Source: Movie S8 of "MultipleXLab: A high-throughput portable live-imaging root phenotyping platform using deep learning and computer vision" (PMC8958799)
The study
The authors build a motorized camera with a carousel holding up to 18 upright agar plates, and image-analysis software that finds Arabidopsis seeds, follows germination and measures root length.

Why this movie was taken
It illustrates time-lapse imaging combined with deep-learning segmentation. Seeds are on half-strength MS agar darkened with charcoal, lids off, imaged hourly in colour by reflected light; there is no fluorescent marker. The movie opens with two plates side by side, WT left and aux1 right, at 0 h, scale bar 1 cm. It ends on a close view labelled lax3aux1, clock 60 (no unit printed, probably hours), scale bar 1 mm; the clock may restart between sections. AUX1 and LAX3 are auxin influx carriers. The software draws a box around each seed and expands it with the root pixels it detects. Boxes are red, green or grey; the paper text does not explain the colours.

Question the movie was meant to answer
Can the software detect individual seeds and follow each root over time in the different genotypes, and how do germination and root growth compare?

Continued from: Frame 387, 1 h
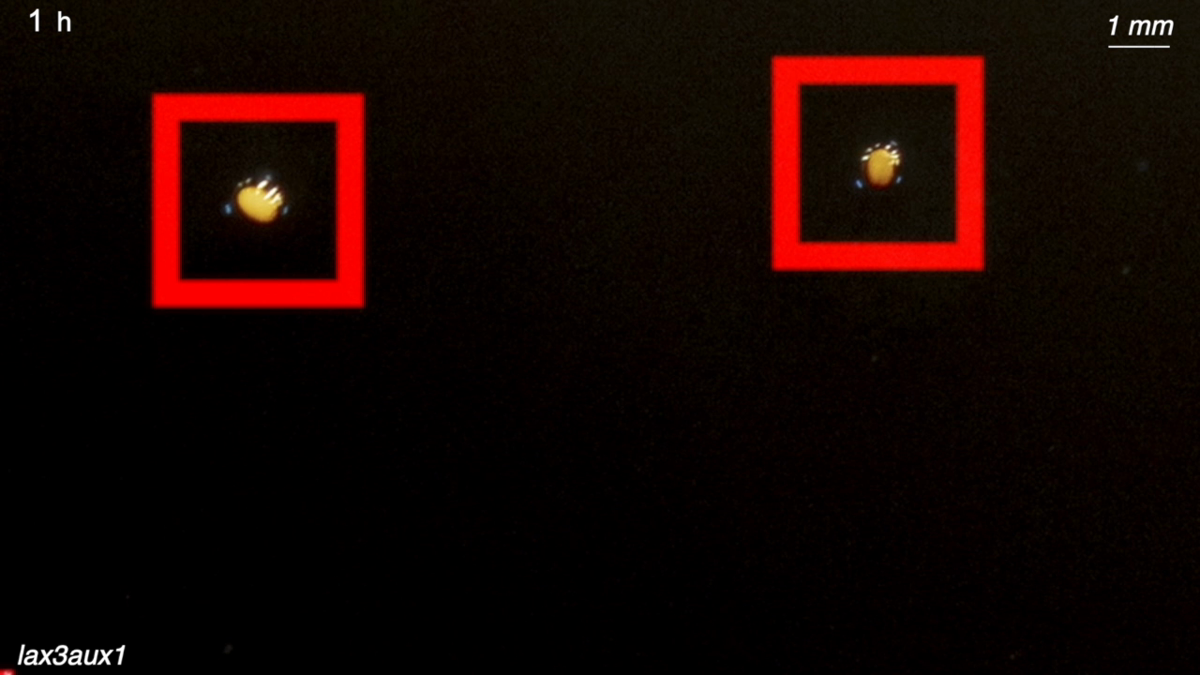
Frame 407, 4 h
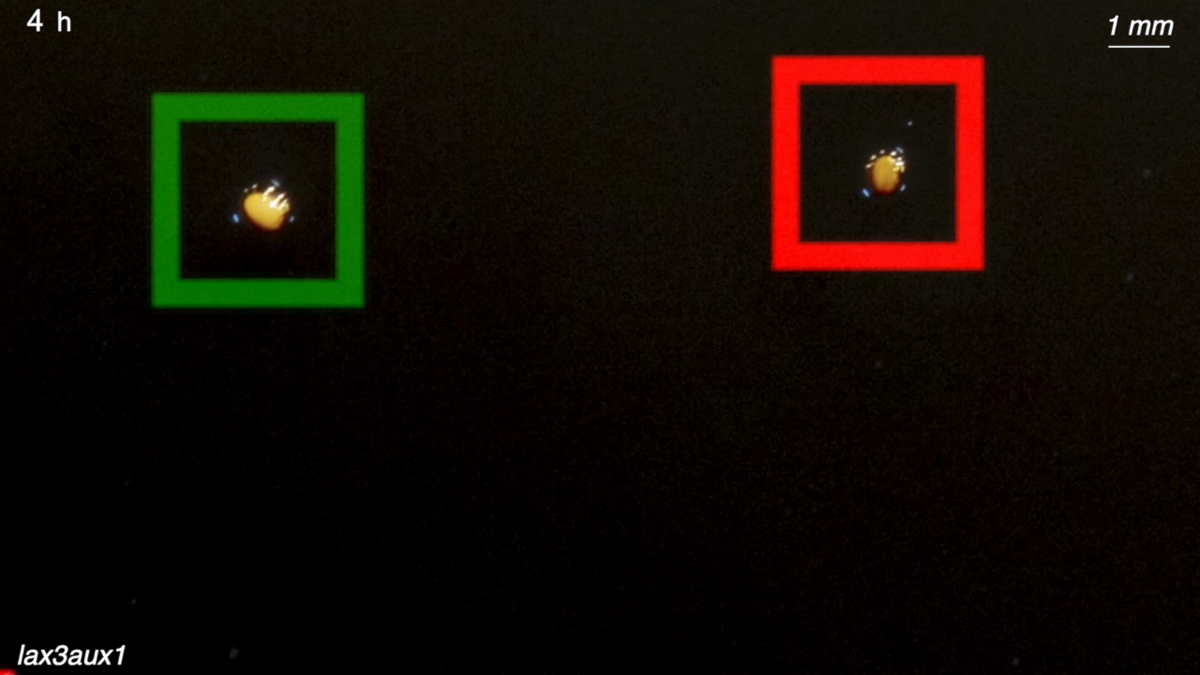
Both lax3aux1 embryos remain enclosed over these three hours, since neither seed shows a split coat or a pale radicle tip. Growth force is probably still building in the embryonic axis while the endosperm cap weakens, changes that need not alter the seed's outline. In other Arabidopsis work the brittle coat splits first and the radicle pierces the endosperm later, but neither step is resolved here.

One seed enters the germinated class by about 2 h, drops out at 3 h and returns by 4 h. Radicle emergence cannot reverse, so this embryo did not germinate and then ungerminate; the software is more likely wavering over an ambiguous seed. Its lower edge looks slightly blunter, which could be an early swelling over the radicle, but small changes in glare or focus could do the same. Both seeds shift together with specks on the agar, so that movement is not growth.

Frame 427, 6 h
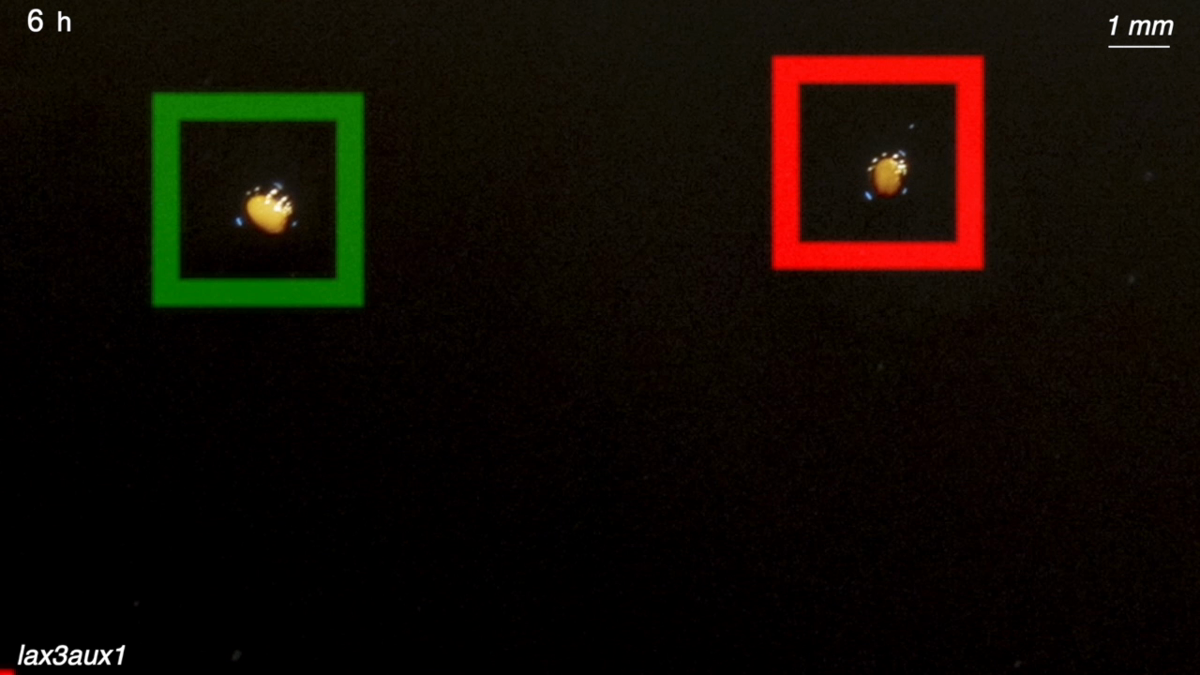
Both lax3aux1 embryos are still held inside their seeds. Over these two hours neither shows a split coat or a pale radicle tip, so any progress is internal, probably continued loosening of endosperm walls and water-driven stretching of the embryonic axis.

The seed classed as germinated now keeps that class throughout, where it wavered before. Its lower end may have become a little more angular, as if the radicle were pressing outward from beneath the coat, but its length grows by less than 1%, within the variation in glare and focus, and no root tissue is exposed. A steadier class over an almost unchanged outline is weak evidence that emergence is near. The neighbouring seed stays a smooth oval, still classed as ungerminated.

If one does germinate first, that would fit the wide spread in timing among the lax3aux1 seeds seen earlier; such spread is normal even among genetically identical seeds and need not involve auxin uptake.

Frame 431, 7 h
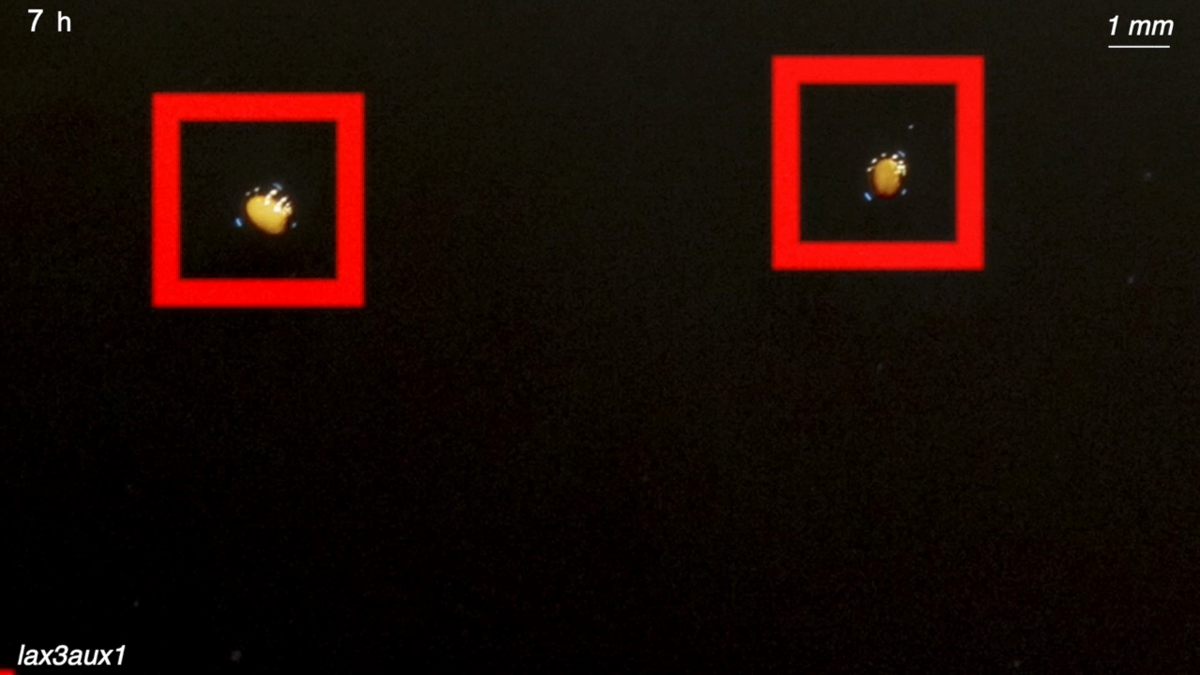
Neither lax3aux1 embryo has broken out during this hour: both seeds keep their outlines, with no split coat or pale radicle tip. The seed that had been classed as germinated returns to the ungerminated class without any visible change in its shape. An emerged radicle cannot be withdrawn, so this seed had most likely not germinated, and the detector is still undecided about a slightly angular seed. The blunt lower end has not advanced; it may be early swelling over the radicle, or simply how this seed is shaped or lit.

An hour without outward change does not mean the embryo is idle. Wall loosening in the endosperm and early stretching of the axis are probably continuing, and both can go on for hours before the surface gives way.

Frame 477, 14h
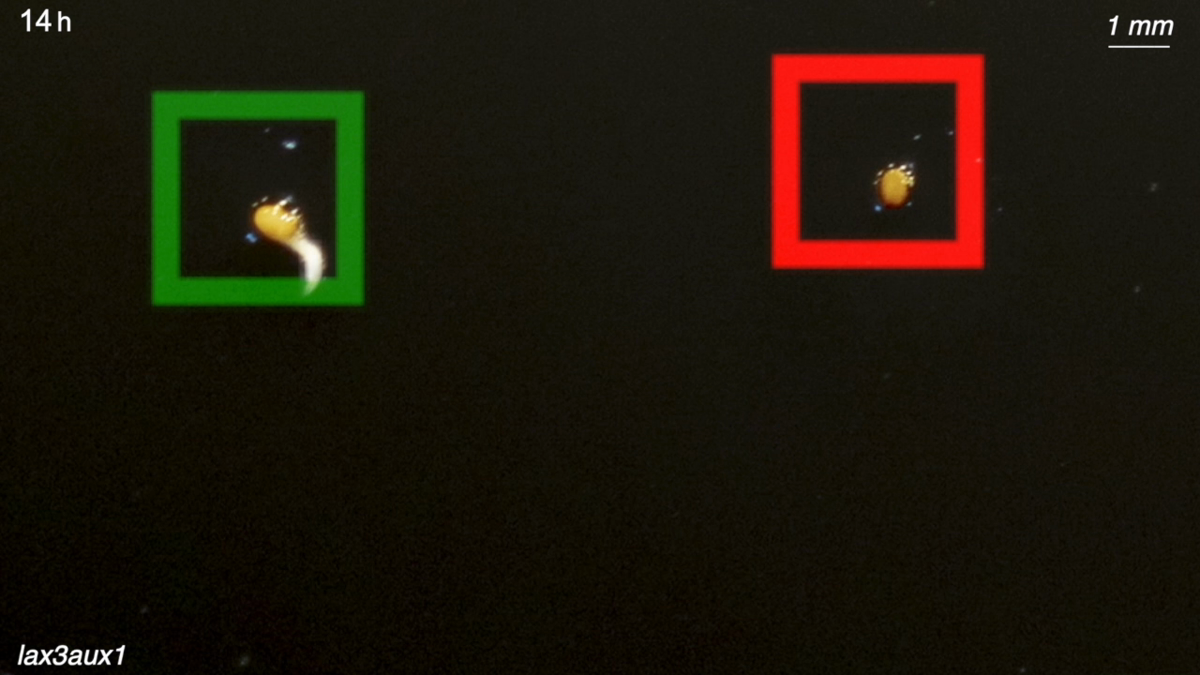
One lax3aux1 embryo has now germinated: axis expansion has overcome the endosperm's restraint and pushed the radicle out. The seed keeps almost the same length to about 8 h and lengthens by a few percent by 9 h. By 10 h it is about 13% longer than at 7 h, and its lower flank opens into a ragged pale margin, probably the seed coat splitting over the swollen radicle end. The pale tip first shows around the end of that hour and is about 0.5 mm long by 11 h. It reaches roughly 1 mm by 14 h, with most of the gain in the first two hours. Such a sudden release after a long quiet phase suggests stretching of existing axis cells under turgor, with little need yet for meristem divisions; in other work the coat splits first and radicle cells divide only after emergence (PMC4810365).

The radicle leaves obliquely from the end that had looked blunt, so that shape was probably early swelling, then curves downward, slightly past vertical. Residual gravity sensing could do this, but so could straightening of the folded embryo or contact with agar. Its neighbour remains intact, so timing differs between these two seeds of one genotype.

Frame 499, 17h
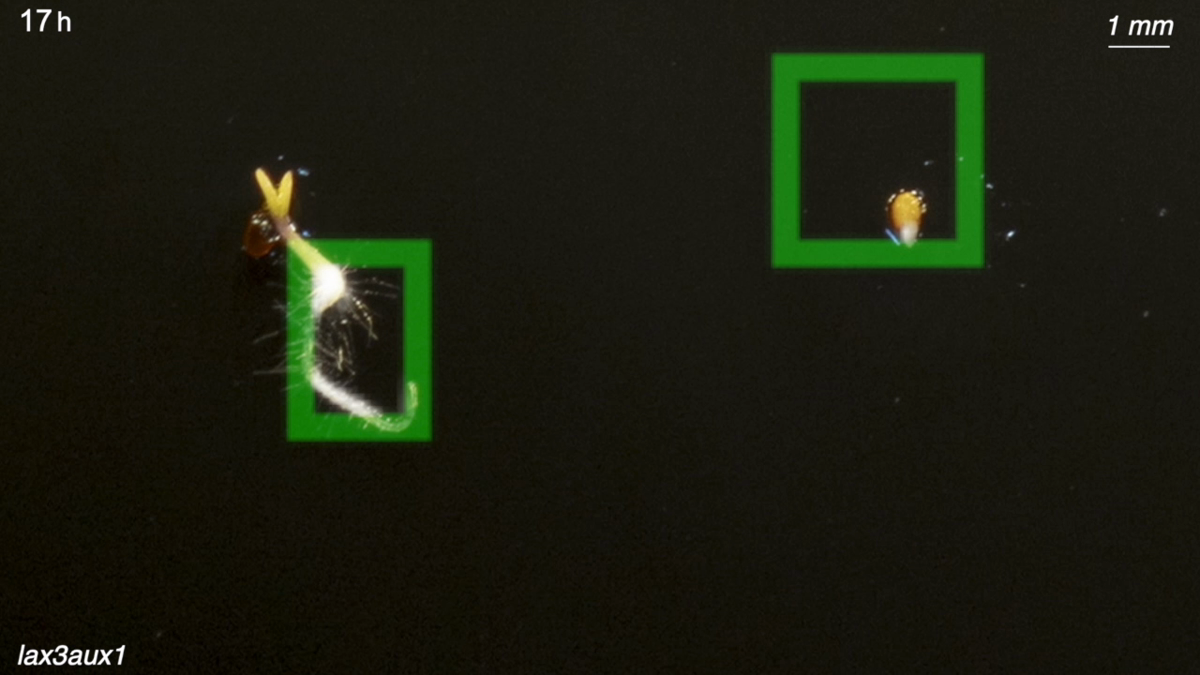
The first lax3aux1 embryo has become a seedling, while its neighbour is only now germinating. The first seedling's free cotyledons, empty coat and long root hairs all appear while the clock still reads 14 h. These are the same plants as in the wide view, where the same jump occurs, so time has been skipped here and growth across it has no usable rate.

Hairs encircle the swollen root–hypocotyl junction; in other work such collet hairs anchor seedlings and help absorb water. From then to 17 h the root adds roughly 0.8–1.1 mm, so cell expansion and probably meristem supply continue. Yet its tip turns sideways, then upward and slightly back. That fits weak gravity steering without AUX1 and LAX3, though agar friction could contribute. The downward curve at 14 h was no sign of lasting gravity response.

The cotyledons spread apart, probably by uneven cell expansion at their bases. The neighbour's lower end turns paler and slightly pointed by about 16 h, probably the coat thinning or splitting over the radicle. It then exposes a short, downward-pointing radicle by 17 h, showing delayed germination rather than inviability.

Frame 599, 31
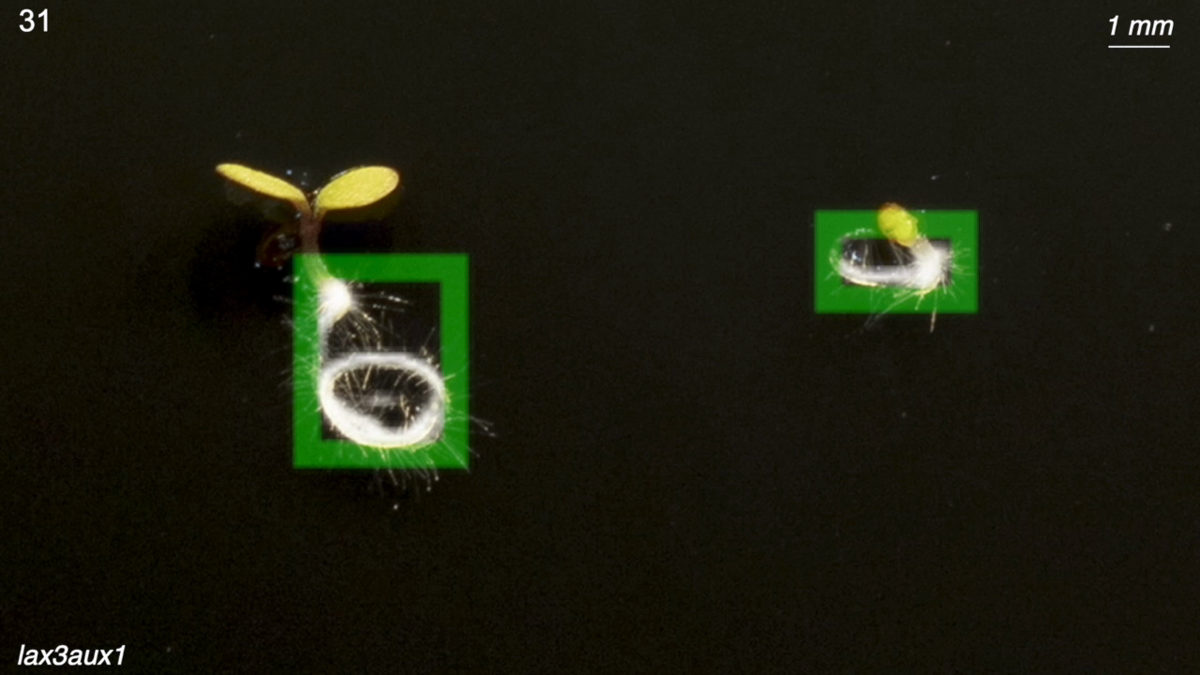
Without AUX1 and LAX3, the first root elongates in one continuous turn that gravity does not correct. Its tip, rising at 17 h, heads backward by 19 h, descends by 22–24 h, then passes straight through downward and follows its own older root to complete the loop by 31 h. The root adds very roughly 4–5 mm, so meristem supply and cell expansion are probably intact while the auxin asymmetry that should hold a descending tip on course is weak. Contact with the older root may have guided the last part.

The neighbour's root grows downward until about 19 h, then turns sideways and curls up and back by 31 h, while hairs develop around its collet. It coils the opposite way, which argues against a plate-wide cue or fixed twist setting direction.

The first seedling's cotyledons enlarge and spread; one dips by 24–26 h and then rises, probably through unequal petiole growth. Its hypocotyl becomes more upright, so shoot steering persists.

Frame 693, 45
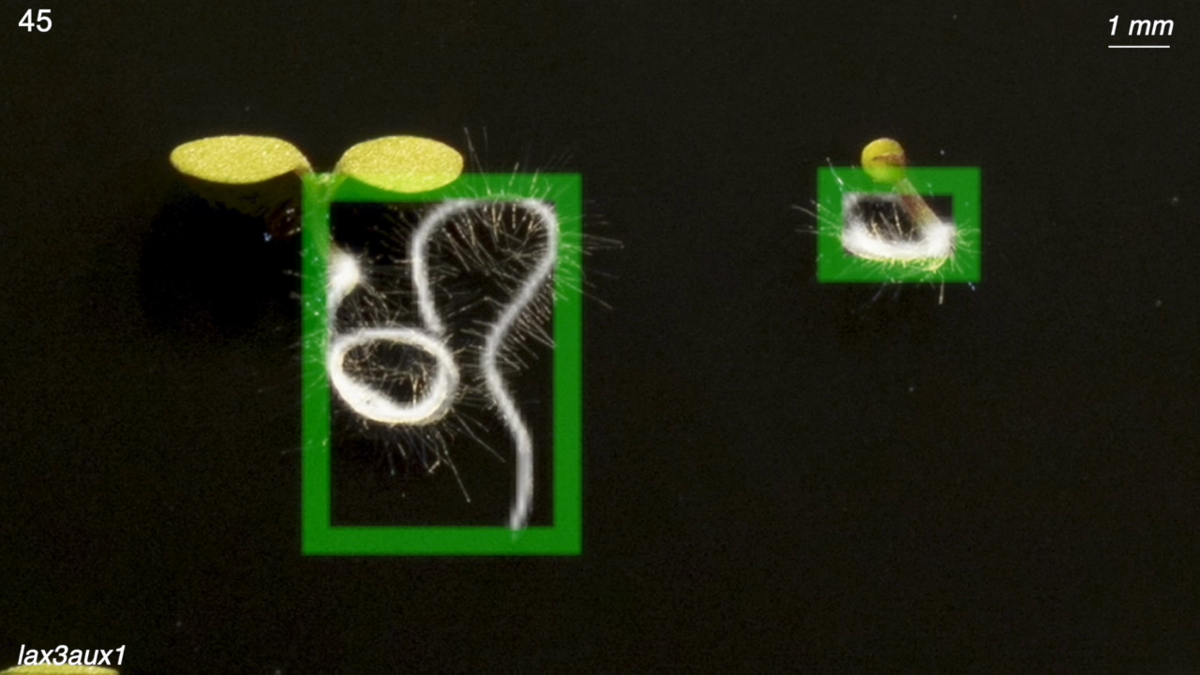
The first lax3aux1 root escapes its coil, and its growing zone is more active than before. It leaves the loop upward by 32 h, arches over by 38 h, swings down and back by 40 h, then reverses and descends almost vertically by 45 h. It adds very roughly 9 mm, about twice the gain of the previous 14 h, probably because a mature meristem supplies more cells for rapid expansion. The turn reverses handedness, arguing against fixed twisting. Reaching vertical could reflect delayed residual gravity steering, but it could equally be one phase of continued swinging from tip circling and agar friction.

Hairs fill the arch only after the tip has passed, leaving the young end smooth, as expected when epidermal cells finish elongating before hairs lengthen.

The neighbour's root stays coiled, probably retracing itself along the thickening lower side, so its elongation is hidden. Its shoot rises and loses its seed coat by about 38 h, while the first seedling's cotyledons broaden.

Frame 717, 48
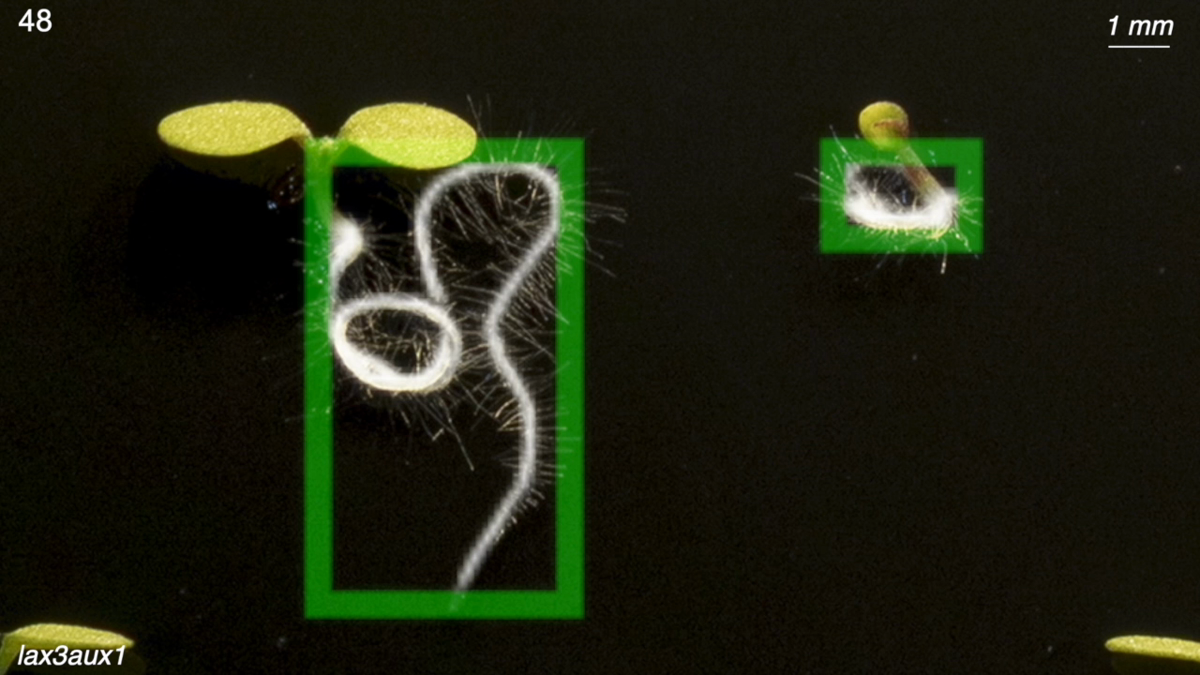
The first lax3aux1 root is descending by alternating bends rather than settling onto vertical. Its tip adds about 2 mm at a steady pace, near the rate of the previous interval, so meristem supply and cell expansion remain active. By 46 h it leaves its near-vertical path and then runs obliquely, roughly 30° off, back beneath its own coil, so the swings are not clearly narrowing. Unequal expansion of the two flanks probably makes each bend. Circling at the tip, agar contact and weak gravity correction could all contribute, as in the waving of the WT roots.

Epidermal hairs now line the last bend, which was nearly smooth at 45 h, while about 2 mm behind the tip stays bare, so hair outgrowth is keeping pace with elongation.

The cotyledons appear about 10% longer, consistent with cell expansion. The neighbour's coil is essentially unchanged.

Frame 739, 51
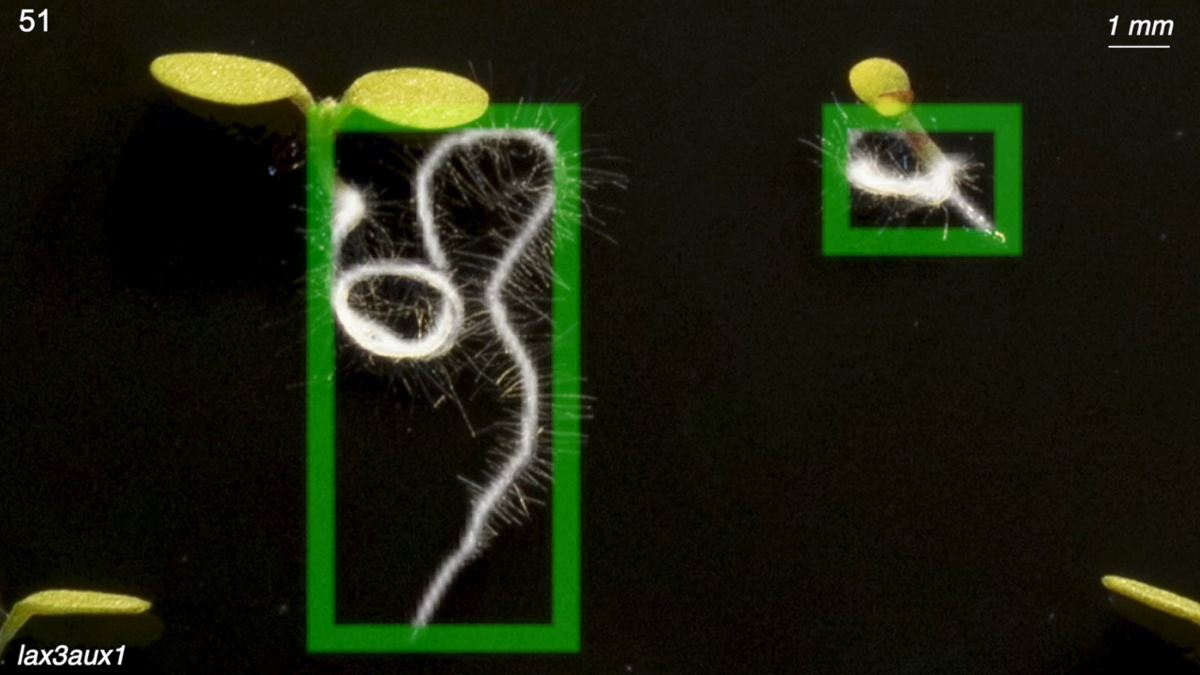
The neighbour's lax3aux1 root has broken free of its coil, exposing growth that was probably hidden against older tissue. A tip shows beside the base of the hypocotyl by about 49 h, becomes distinct by 50 h, and reaches roughly 1 mm beyond the coil by 51 h. A root this well advanced on exit fits a tip that kept elongating around the loop and then slipped past the collet. It runs nearly straight and obliquely downward, like the first root's later escape, so neither coil was a permanent state. Residual gravity response or release from contact could explain the straightening.

The first root adds about 1.3 mm, somewhat less than over the previous three hours, and holds its slant about 30° off vertical with only slight waviness. Hair growth keeps following the tip. Its far cotyledon lifts, probably through unequal petiole expansion, while the neighbour's visible cotyledon widens by roughly a fifth, by cell expansion or by turning more face-on.

